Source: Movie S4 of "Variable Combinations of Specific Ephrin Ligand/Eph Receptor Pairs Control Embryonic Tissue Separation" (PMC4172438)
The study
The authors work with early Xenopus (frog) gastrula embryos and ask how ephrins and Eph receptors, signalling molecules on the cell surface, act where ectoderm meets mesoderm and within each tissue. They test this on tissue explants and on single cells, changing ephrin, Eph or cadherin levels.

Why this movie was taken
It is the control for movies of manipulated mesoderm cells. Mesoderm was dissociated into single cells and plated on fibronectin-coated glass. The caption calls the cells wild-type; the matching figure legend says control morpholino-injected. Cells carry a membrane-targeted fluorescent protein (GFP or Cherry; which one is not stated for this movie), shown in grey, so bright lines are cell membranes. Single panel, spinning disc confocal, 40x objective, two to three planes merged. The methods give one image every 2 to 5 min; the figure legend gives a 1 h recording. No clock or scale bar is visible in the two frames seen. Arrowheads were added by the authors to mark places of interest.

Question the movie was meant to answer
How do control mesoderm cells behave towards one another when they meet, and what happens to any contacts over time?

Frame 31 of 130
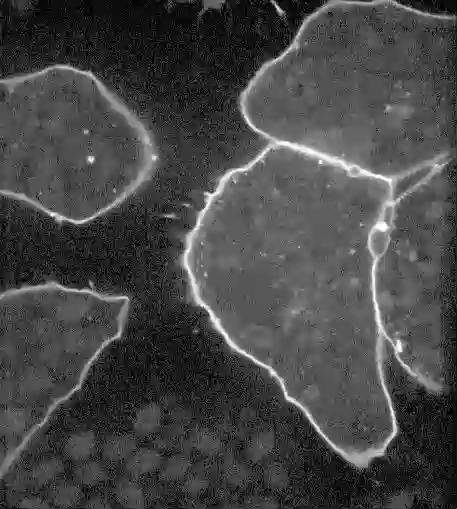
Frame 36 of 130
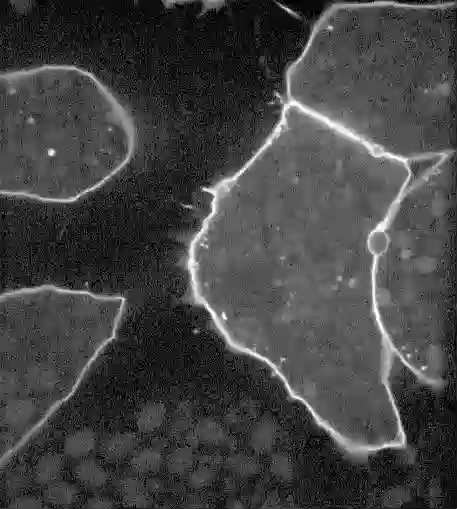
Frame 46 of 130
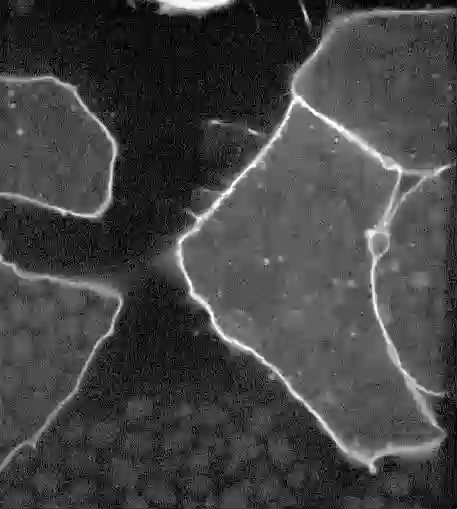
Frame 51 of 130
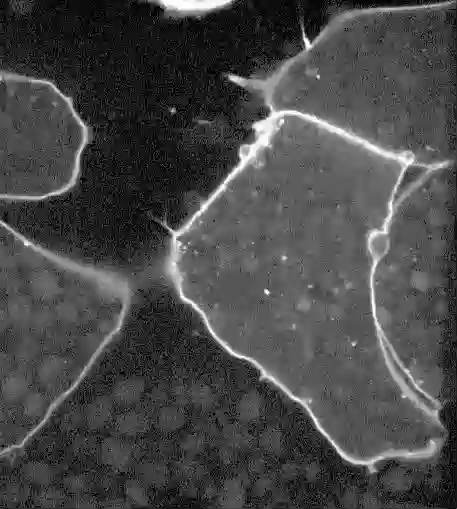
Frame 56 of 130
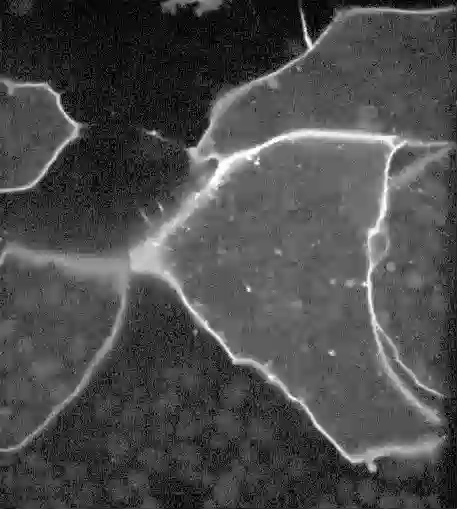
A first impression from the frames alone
A junctional membrane ring stays fixed to the substrate while the contact slides off it, and moves only after its neck is lost. Seen: by eye on the contact sheets, the ring keeps almost the same field position from about frame 31 to 101, while the contact bends, unzips and moves past it. It first lies in the contact, then bulges into the flanking cell (61-71), hangs by a bright neck (about 76-97) and is separate by 101. Only then does it drift deeper into the flanking cell (106-123). Inference: the contact may retreat from an anchored structure, with no active pull on the ring by the flanking cell. The anchor could be a membrane column around a fibronectin adhesion, or engulfed material stuck to the glass. Movement starting with neck loss would suggest loss of an anchor or entry into intracellular traffic. Established: Eph-ephrin complexes can drive uptake of a neighbour's membrane, but such uptake does not predict a substrate-fixed stage.

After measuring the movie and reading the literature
Membrane ring stays put, then moves away
In a film of frog embryo cells, one membrane ring between two cells stayed within a few pixels while the cell border and nearby yolk moved; once its link to the border was gone, it moved for three images and then slowed again.

The part that matters most cannot be tested here: whether the ring is fixed to the substrate. The movie has one colour, merged planes and no adhesion marker. What can be tested is how the ring moves, and this is one ring in one movie.

When two frog mesoderm cells lie against each other, a membrane ring about 20 px across sits in their contact. It is present in the first image, in the wedge where the cells overlap, earlier than the first reader said. Over 16 images (frames 18-103) it keeps within 2.6 px in x and creeps 11 px in y. Meanwhile the contact 30 px below moves 23 px left. Yolk beside the ring moves 6.25 px per image on average, the ring 1.40 px. The ring moves less than the yolk in 13 of 15 steps. The slope of zero is partly cancellation: 10 of 15 steps agree weakly in direction, so a small drag by the cytoplasm is possible.

The bright neck is present at frame 98 and gone at 103; the ring's first large step is 103 to 108. It moves for three steps roughly with the yolk, once nearly twice as far, then slows. In the last two steps it does not follow the measured flow. The slope of 0.96 after release therefore rests on three of five steps. One event cannot show that neck loss causes movement.

A blob beside the cells is nearly still from frame 83, which argues against late stage drift. A smaller ring in the same field moves, so not every ring is held.

The lumen is as bright as cytoplasm and much brighter than medium, which makes a fluid-filled macropinosome unlikely. I favour a membrane-bounded body held near the glass, wrapped and enclosed by the flanking cell (about 40%). A pinched-off column of the central cell (27%) and a hold by the flanking cell's own cortex (18%) remain open.

The full sequence appears in 0 of 5 other movies opened; S5 has a slow enclosed ring, a partial parallel. The passages of the paper I read and Figure 5 do not mention it. The nearest known work is membrane uptake from neighbours in Xenopus gastrula endoderm (PMC5589415). What is left as new is a single tracked case in mesoderm with a held stage before release. Two-colour z-stacks with an adhesion marker would decide.

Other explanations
1. A finger or column of the central cell held by its own adhesion, pinched off and taken up by the flanking cell (trans-endocytosis). For: broad bright neck at frames 78-98, cytoplasm-like lumen. Against: lumen level does not rise as the central cell brightens from about 90 to 126. One colour, so not decided. About 27%.

2. Held by a structure inside the flanking cell, such as cortex, instead of by glass. For: creep in y, weak agreement of direction with yolk in 10 of 15 steps, slow ring in S5. Against: ring steps are smaller than yolk flow in 13 of 15 steps and the slope is near zero, though cortex need not follow yolk. About 18%.

3. The flanking cell actively draws the ring in before release. Against: the ring does not move into that cell before frame 103; the border leaves it. About 5%.

4. Fluid-filled pocket closing as a macropinosome. Against: lumen 103-129 against medium about 17, though out-of-focus light could fill part of it. About 5%.

5. Artefact of repeated frames, drift or display. Against: 16 separate images, with contact and yolk moving in the same images, and a still blob from frame 83. Early drift of a few pixels is not excluded. About 3%.

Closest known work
PMC5589415 (opened; nearest): Xenopus gastrula endoderm, ephrinB1-dependent macropinocytosis and trans-endocytosis at retracting rears, with cytoplasm-filled vesicles inside vesicles, sizes 0.05-3 um. Same: Xenopus gastrula cells take in a neighbour's membrane where a contact is resolved. Differs: endoderm, rear tails, and no fixed stage in the passages read. Left as new: one tracked ring in mesoderm that is held, then moves after neck loss.

PMC13522565 (opened): zebrafish epithelial cells engulf apoptotic cells and lipid aggregates through phagocytic cups. Differs: in vivo, targets pushed about.

PMC9023195 (opened): review; migrasomes left behind by migrating cells, 0.5-3 um, taken up by surrounding cells. Differs: retraction-fibre organelles, none shown here.

PMC8085119 (abstract opening only): mouse blastocyst, apoptotic cells cleared by neighbours.

No hit in seven searches described a held body that moves on neck loss; that is a limited search.

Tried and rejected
First ring tracker lost the ring after frame 103; replaced by a circle fit. Automatic contact position at ring height locked onto the ring's own left rim, so contact motion comes from rows above and below and the kymograph. Flow boxes in checks could include the ring; redone with exclusion: same contrast, but last two steps disagree. Bottom yolk as drift reference rejected because it moves by itself. S3 debris not usable as a fixed control.

Correction to my first version: it said ring and yolk disagreed in size and direction in 14 of 15 steps. That was not measured and is wrong; the counts are now given. It also said about 17 images; the number is 16.

